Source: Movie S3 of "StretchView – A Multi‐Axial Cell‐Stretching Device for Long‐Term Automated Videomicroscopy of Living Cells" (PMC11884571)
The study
The authors build a vacuum-driven device that stretches cells grown on a thin, collagen-coated elastic PDMS membrane while they are filmed, and test it on confluent monolayers of MDCK cells (dog kidney epithelium).

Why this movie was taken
It is the stationary (no stretch) condition, for comparison with cyclically stretched monolayers. The cells constitutively express E-cadherin-RFP, a cell-cell adhesion protein. Left panel: phase contrast, with the time in hours at top left and a 50 µm scale bar. Right panel: the same field, background-subtracted E-cadherin fluorescence, colour-coded from dark blue (low, 20) to yellow (high, 150; arbitrary units). The inset plots summed E-cadherin fluorescence over time, relative to the first frame; a red circle marks the current time. Epifluorescence, 20x air objective. The printed clock runs from 0 to 6.03 h, about 2 min per frame; the inset time axis seems to end earlier, near 5 h, so exact timing is unsure.

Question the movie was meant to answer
What do the amount and location of E-cadherin signal do over several hours in a monolayer that is not stretched?

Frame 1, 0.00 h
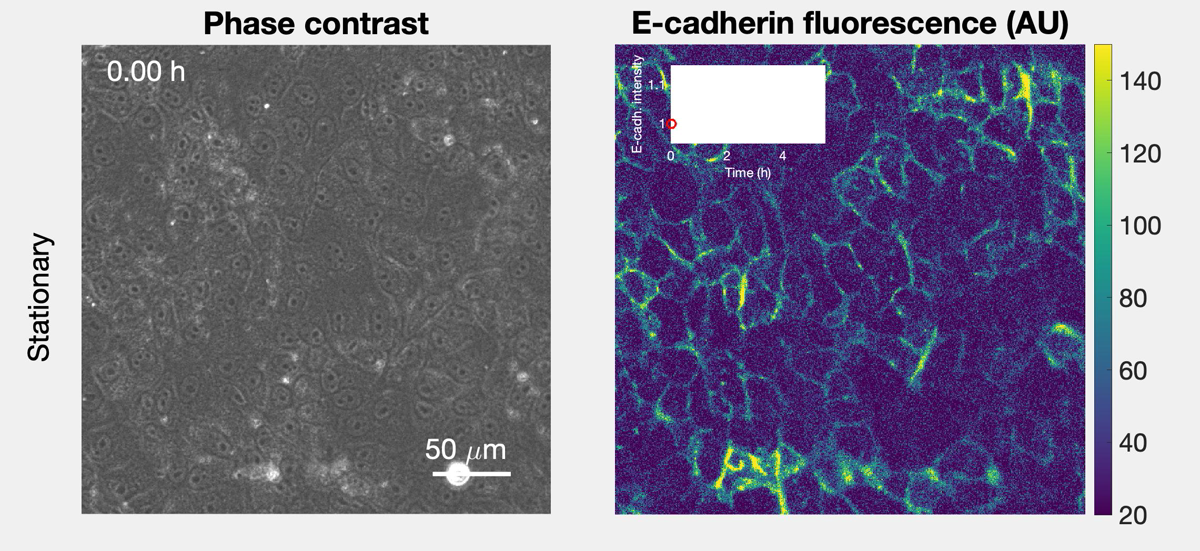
These MDCK cells form a confluent kidney epithelium, a sheet held together by E-cadherin. On each cell, the extracellular domains of this protein bind E-cadherin on the neighbour in a calcium-dependent way, while its tail connects through β- and α-catenin to the contractile actin cortex. In other work, these junctions are both strong and dynamic: E-cadherin is continually delivered, endocytosed and recycled, and actomyosin tension influences how much stays at a contact. With no stretch imposed, the experiment asks what the cells' own tension, movement and turnover do to the amount and location of E-cadherin-RFP, giving a baseline for the stretched sheets.

At the start the sheet appears continuous, with closely packed nuclei in phase contrast and no obvious gaps. E-cadherin-RFP already outlines many cells, so adhesion is established, but it is very uneven. A few contacts and one cell cluster are intense, with some diffuse signal over the cell bodies there, while other areas are barely outlined. Since the sheet is intact there too, the dim areas probably contain cells expressing little of the fusion protein, or junctions out of focus, rather than cells lacking adhesion; unlabelled endogenous E-cadherin would not show. Taller or tilted contacts could also look brighter in epifluorescence. Total signal is set to 1 here.

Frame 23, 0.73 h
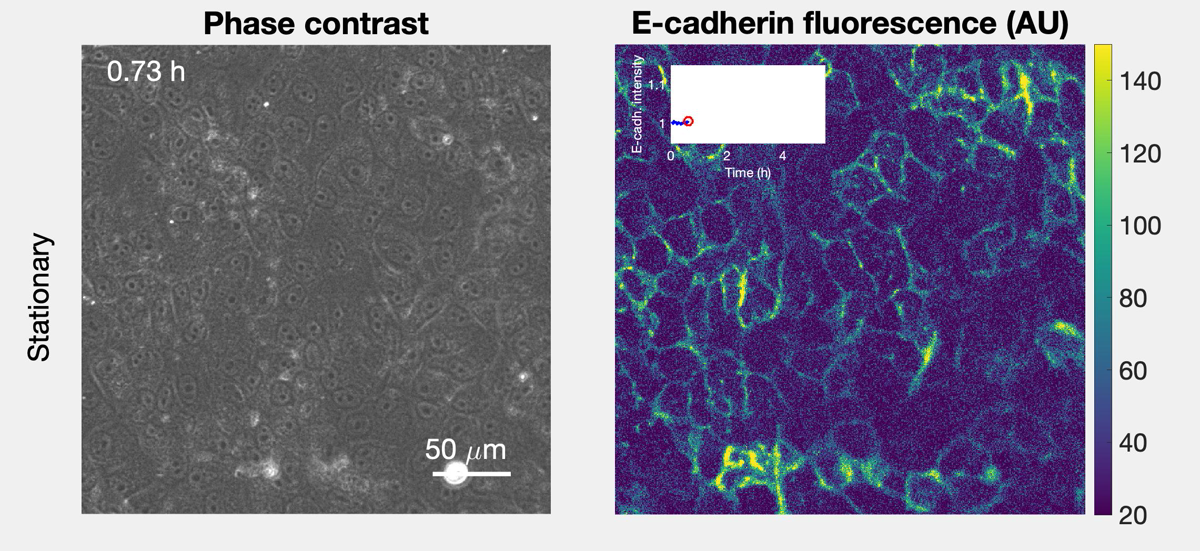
The unstretched sheet is holding its total E-cadherin steady while reshaping individual contacts: the summed signal stays within about a percent of 1, and most cells keep the same outlines and neighbours. In other work, junctional E-cadherin exchanges within minutes but the whole protein pool turns over in hours, so a flat total over 0.73 h fits balanced supply and loss without testing it strongly. It also argues against large net bleaching so far.

Local changes are clearer. In the intense cluster, the bright contacts gradually bend and draw into a more compact pattern, while one long straight contact near the sheet's centre-right dims toward one end and stays concentrated along the rest. The bright contact to its left barely changes. Cortical contraction and small cell movements are probably tilting, shortening or gathering these junctions; a change in junction height or tilt could contribute without any E-cadherin being added or removed. No gaps open.

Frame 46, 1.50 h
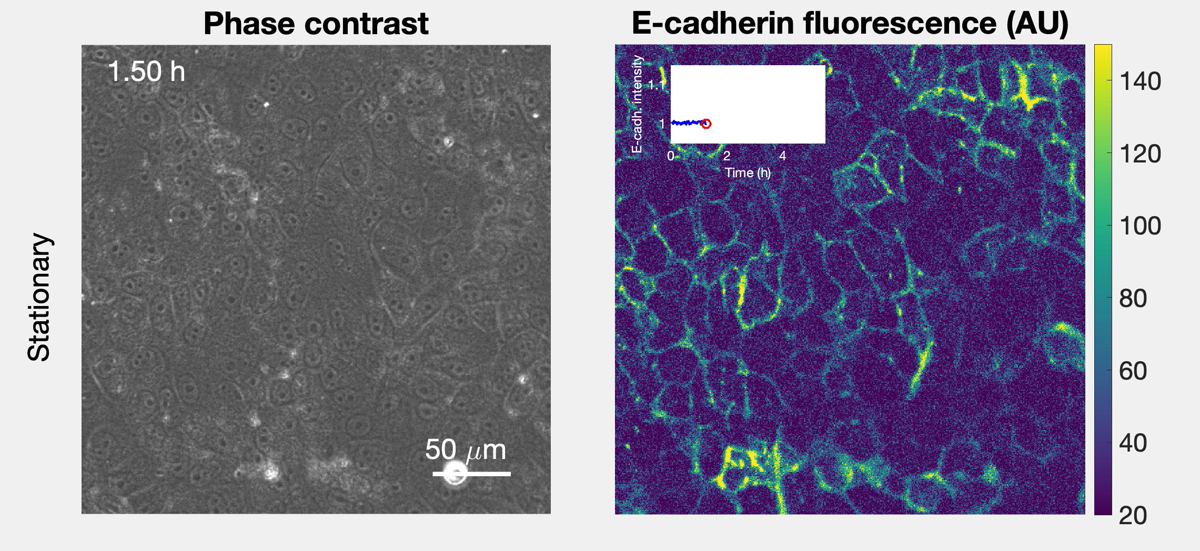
The sheet still keeps its total E-cadherin-RFP constant, now for 1.5 h, while some contacts brighten and others fade. The long contact at centre-right narrows from a broad, diffuse-edged band into a thinner line, and its bright stretch lengthens from about 18 to 33 µm as signal returns toward the end that had dimmed earlier, so that dimming was not a lasting loss of adhesion. The contact was probably a tilted lateral membrane that became more upright as the neighbouring cells shifted, stacking the same protein into a narrower projection; clustering of E-cadherin under local tension could look similar.

In the group near the upper right, the long bright junction loses most of the signal from its lower part, while the upper part stays intense and the branch leaving its lower end brightens. The cells around this meeting point are probably shifting, so that one stretch of membrane tilts or thins as another stands up or gathers protein. Most cell outlines and neighbours persist, and phase contrast shows no gaps. Without imposed stretch, junctions remodel locally over tens of minutes while the sheet stays connected. The summed signal alone cannot separate redistribution from balanced synthesis and degradation.

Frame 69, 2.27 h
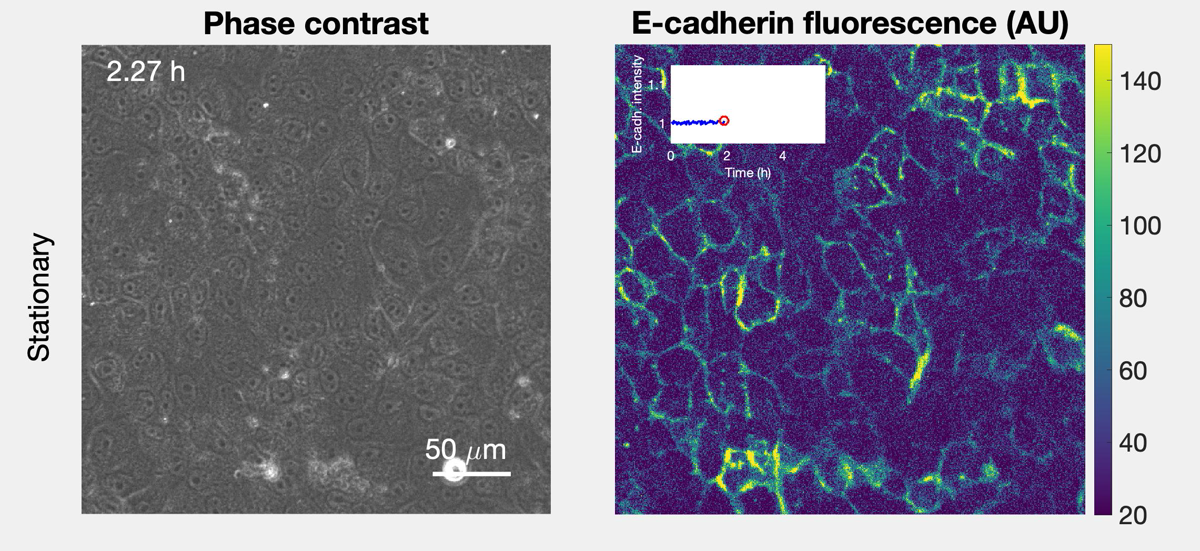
The sheet keeps its E-cadherin-RFP total near 1 while individual contacts go on remodelling. The clearest case is the long centre-right contact: its bright stretch shortens from about 35 to 28 µm, becomes thicker and shifts toward its lower end, while the upper end dims and bends. The neighbouring cells have probably contracted or changed height there, gathering or stacking junctional membrane, so simple uprighting, suggested earlier, is less sufficient by itself. At about 1.93 h a phase-bright, refractile spot appears at this contact between one frame and the next, within about 2 min. That is abrupt for a cell rounding up, and the nuclei beside it look unchanged, so it is probably a particle settling on the sheet rather than an extruding cell; the contact had already begun to shorten.

In the upper-right group, the thick bright junction and the branch at its lower end stay strong, with the junction narrowing only slightly. Near the right edge, a broad, diffuse contact sharpens into a thin line. Neighbours mostly persist and no gaps open, so local rearrangement is not costing the sheet its cohesion.

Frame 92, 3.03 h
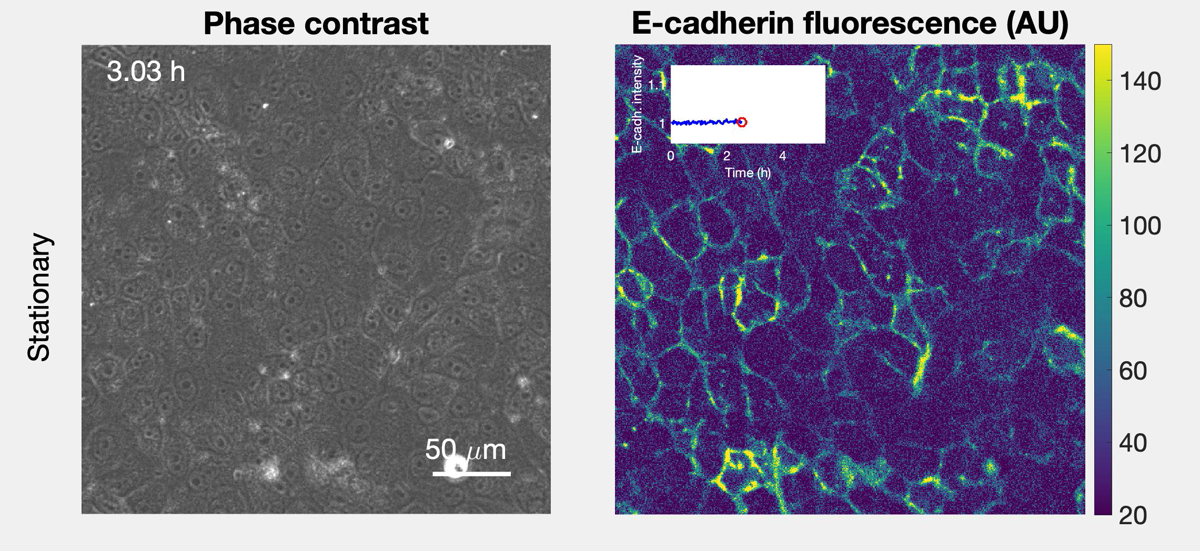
The unstretched sheet keeps its E-cadherin-RFP total near 1 at 3 h, while the pace of remodelling differs between contacts. The long centre-right contact has largely settled: its bright stretch keeps nearly the same length, about 30 µm, and place, becoming a little narrower and straighter, while the thinner contacts feeding its upper end stay connected and grow slightly clearer. The gathering that shortened it earlier was therefore a passing rearrangement, and tension between these cells has probably come closer to balance. The phase-bright spot stays on the contact without any cell rounding up or leaving, as expected of a settled particle.

Elsewhere junctions still shift. In the upper-right group, the branch that had strengthened dims a little, and the thick junction resolves into thinner, separate lines. The intense lower cluster also changes shape: its contacts line up into a five-sided outline, while the contact on the side nearer the centre loses some signal. Small changes in cell shape and junction tilt could do this, as could E-cadherin clustering or trafficking. Most neighbours persist and no gaps open.

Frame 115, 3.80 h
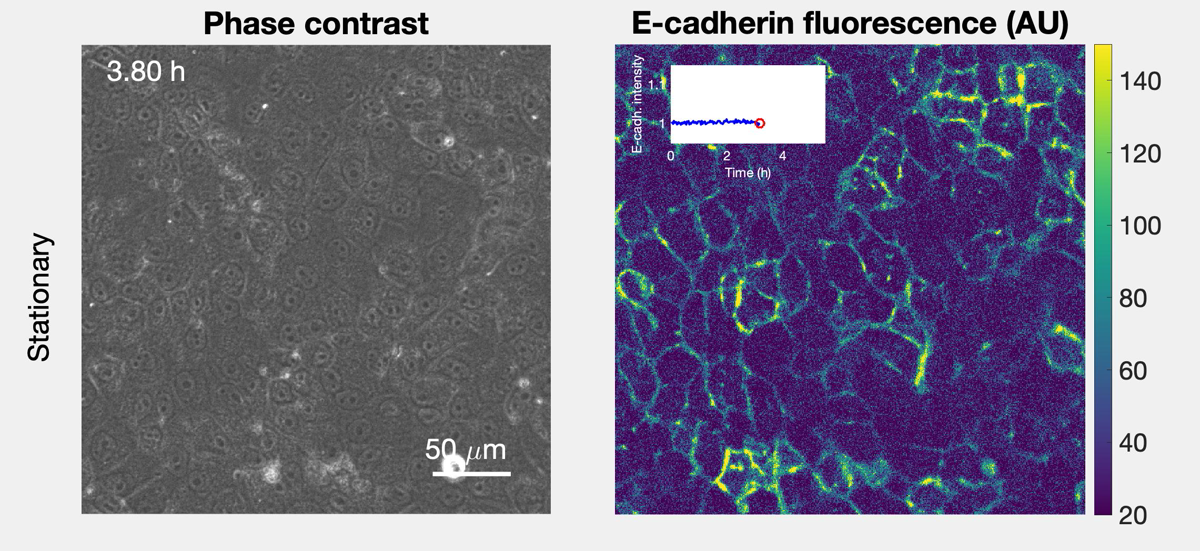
The unstretched sheet still holds its E-cadherin-RFP total near 1 at 3.8 h, and remodelling is now mostly fine adjustment within an almost unchanged network of neighbours. The long centre-right contact keeps its place and narrows a little further, and the branch that joins its upper end becomes brighter and straighter, so E-cadherin is gathering, or the membrane is standing up, along the contact next to it. Such straightening would fit tension pulling along both. The phase-bright spot remains on the contact, with no cell leaving and no gap.

The intense lower cluster keeps its five-sided outline with straight edges, which probably reflects tension along the cortex, although shifts in junction tilt could contribute; its lower corner brightens. In the upper-right group, the lower part of the long junction, which had faded in the first hour or so, has partly recovered, so that fading was not a lasting loss of contact. Beside the compact ring near the left edge, a cell's nucleoli are plain until about 3.7 h and then blur, while phase-bright material builds along its border. That could be early preparation for mitosis or a change of height. Redistribution, local turnover and changes in junction height remain possible elsewhere, and no gaps open.

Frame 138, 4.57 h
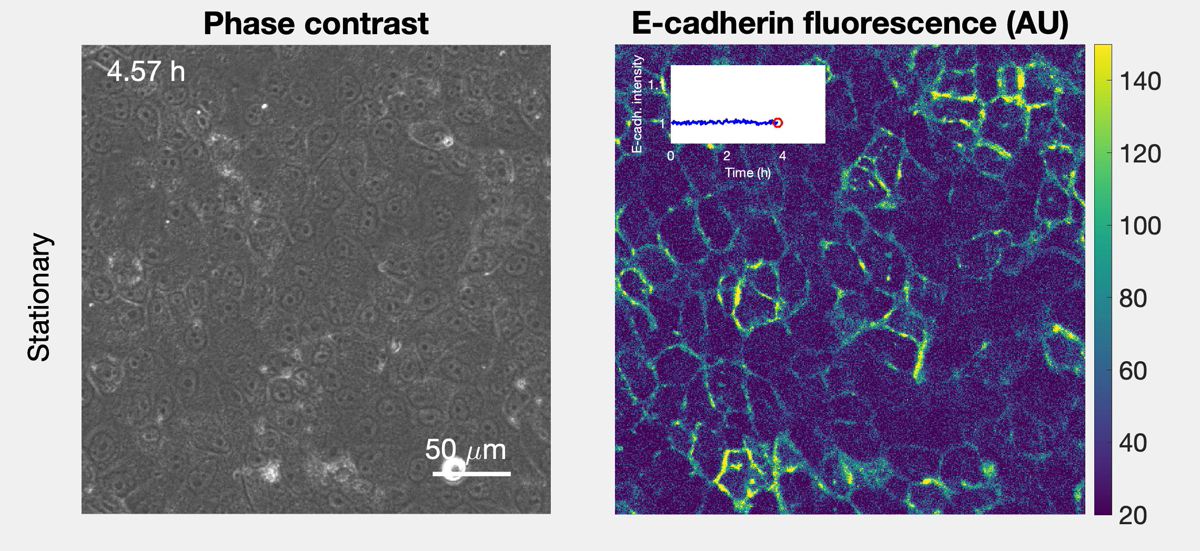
A cell beside the compact ring near the left edge is probably entering mitosis, while the unstretched sheet keeps its total E-cadherin-RFP near 1. The cell's nucleoli are no longer visible, phase-bright granular material forms a rim around a clearer centre from about 3.9 h, and by 4.57 h its E-cadherin outline has drawn in toward a circle. Loss of nucleoli together with rounding fits mitotic entry, though the chromosomes are unlabelled. In other MDCK sheets, mitotic cells round up and grow taller by about 5 µm while keeping extensive E-cadherin contacts with their neighbours [PMC4696517]. Here too the thin outline stays joined to the cells around it and no gap opens. The compact ring belongs to a neighbouring cell: its overall signal hardly changes, but its wall facing the rounding cell turns from a broad, diffuse patch into a sharper line, probably because that membrane is being pulled or tilted by the rounding.

The long centre-right contact keeps its length and branches but slides about 5 µm toward the upper part of the field, so these cells are still moving together rather than at rest. In the upper-right group, the transverse contacts become more continuous. The lower cluster keeps its angular outline and its lower corner goes on brightening.

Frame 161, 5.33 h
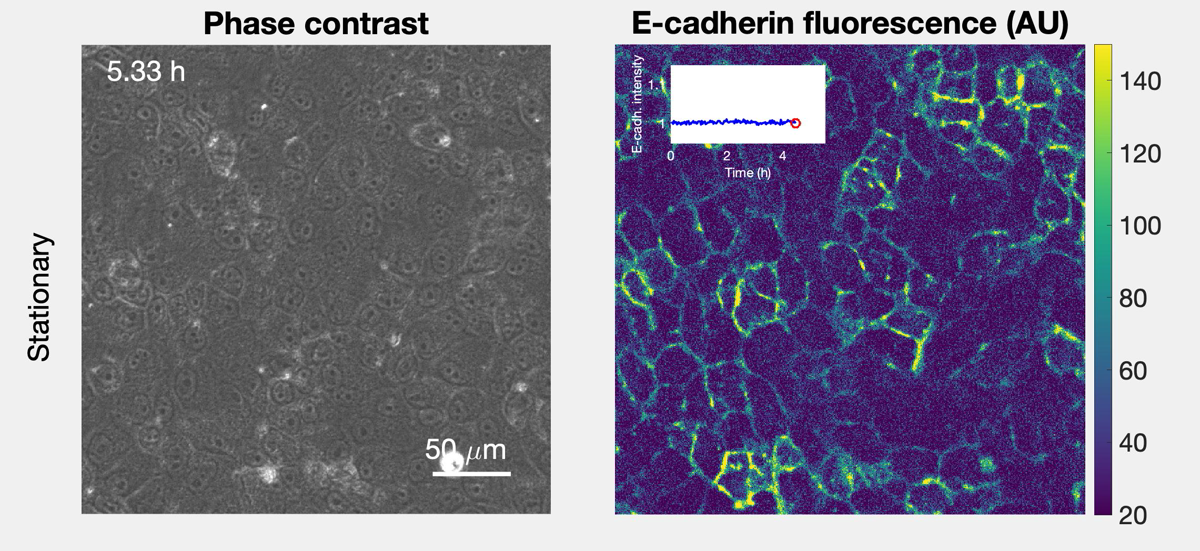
Two cells are now probably in mitosis within a sheet whose total E-cadherin-RFP remains near 1 at 5.33 h. Beside the compact ring near the left edge, the cell noted earlier stays rounded, its E-cadherin outline now a nearly closed circle about 22 µm across, with no nucleoli and at times a darker band across its centre. In the upper left, another cell gains a bright oval outline from about 4.8 h, and by about 5.1 h a dark band also crosses it. The bands could be chromosomes lined up at metaphase, but without a DNA label this is a guess; simple bulging or early extrusion is less likely, because neither cell leaves and both stay in contact with their neighbours. E-cadherin gives little help for the upper-left cell, being faint or hidden by the inset there. The ring's wall against the rounded cell stays a strong straight line, probably held taut as that cell keeps its rounded shape.

The long centre-right contact and its bright branch slide about 6 µm further in the same direction, keeping their connections. The lower cluster keeps straight edges, its lower corner becomes one of its brightest points, and a small cell beside it gains a bright upper border. No gaps open.

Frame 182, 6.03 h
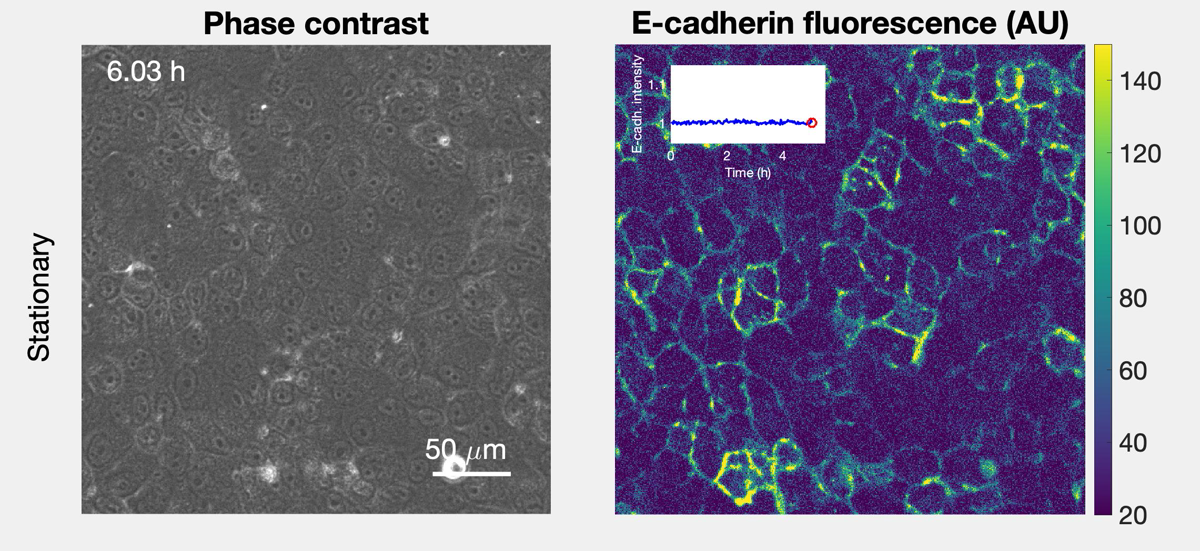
The rounded cell beside the compact ring near the left edge almost certainly divides here, and the sheet takes this without tearing. At about 5.53 h it begins to pinch, and by 5.57 h phase contrast shows two bright-edged lobes. E-cadherin-RFP shows the neighbours following the furrow inward: the ring cell's wall bends from one side and the contact opposite bends from the other, both becoming shorter and very bright. The distance between them falls from roughly 20 µm to about 6 µm by 6.03 h, when the ring cell has become a triangle whose tip points at the opposite bright spot, with one daughter on each side. Diffuse signal over the daughters, clearest at about 5.7 h, then fades as they flatten. In vertebrate epithelia, junctions stay connected to the contractile ring during cytokinesis, and MDCK neighbours reinforce their side of the junction around a mitotic cell [PMC11744050]. The bright spots fit that, although membrane stacked at the furrow would also look bright.

In the upper left, the oval cell pinches by 5.93 h and becomes two adjacent round bodies by 6.03 h, a probable second division still at an early stage. The long centre-right contact shortens and thickens, while the lower cluster keeps its outline. Total E-cadherin-RFP stays near 1, so two cells probably divide without measurable net gain or loss.

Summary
MDCK cells hold their sheet together with E-cadherin junctions linked to a contractile actin cortex. In other MDCK cells, about half of the E-cadherin-GFP at a bleached lateral membrane recovers within 5 min and the rest more slowly [PMC3656260]. Here the unstretched sheet kept its summed E-cadherin-RFP near 1 throughout, while individual contacts changed. The bright stretch of the long centre-right contact shortened, lengthened to about 35 µm, shortened and thickened by 2.27 h, then held its length while its branch brightened and, from 3.8 h, the whole contact slid about 13 µm. The lower cluster went from irregular bright contacts to a five-sided outline by 3.03 h, and its lower corner then brightened strongly. In the upper-right group, part of a junction faded by 1.5 h and partly recovered by 3.8 h. A cell at the left edge lost its nucleoli at about 3.8 h, rounded, and almost certainly divided from about 5.53 h, drawing its neighbours' junctions into the furrow. A second cell, in the upper left, rounded from about 4.8 h and probably divided from about 5.9 h. Most neighbours persisted and no gaps opened.

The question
The movie answers the amount part clearly for the whole field: the inset stays within about 1 percent of 1. Its trace ends at about 5.0 h when the clock reads 6.03 h, so all durations are uncertain by about a fifth. In the companion movies the same kind of plot rises by about a tenth during 3 h of uniaxial stretch and about doubles within 5 h of radial stretch, so the flat line is informative. The sum is a blunt test of junctions, however, because diffuse signal and background make up most of it: the signal standing out above the dim areas rises here by about 8 percent while the dimmest half of the field falls slightly. The corresponding rise in the uniaxially stretched sheet is about 30 percent. Slight sharpening of focus or more upright junctions could explain the small change here. The location part is answered only partly: signal stays mainly at cell contacts and very uneven between cells, with no sheet-wide redistribution, but it shifts contact by contact and around dividing cells. Junction height, tilt or focus could mimic redistribution, and balanced synthesis and loss cannot be separated from slow turnover.

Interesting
First, neighbouring cells differ strongly in E-cadherin-RFP, and this pattern largely persists for 6 h. It probably reflects stable differences in expression of the fusion protein, though junction height could contribute (moderately sure). Antibody staining for total E-cadherin with confocal stacks would test whether adhesion itself varies.

Second, the lower cluster becomes a straight-edged polygon and gains signal mainly at its lower corner, which could mean that tension gathers E-cadherin where contacts meet. I am unsure, because tilt could also brighten a corner and the cluster's edges already sit near the top of the display range. Laser ablation with recoil measurement, myosin imaging and blebbistatin would test it.

Third, the cell dividing near the left edge pulls in two opposite neighbour contacts, which become very bright at the furrow and nearly meet. This could be E-cadherin reinforced under the pull of the contractile ring, or membrane stacked in the light path. I am very sure of division, less so of recruitment. A chromatin label, a membrane marker and fast confocal imaging would distinguish these.

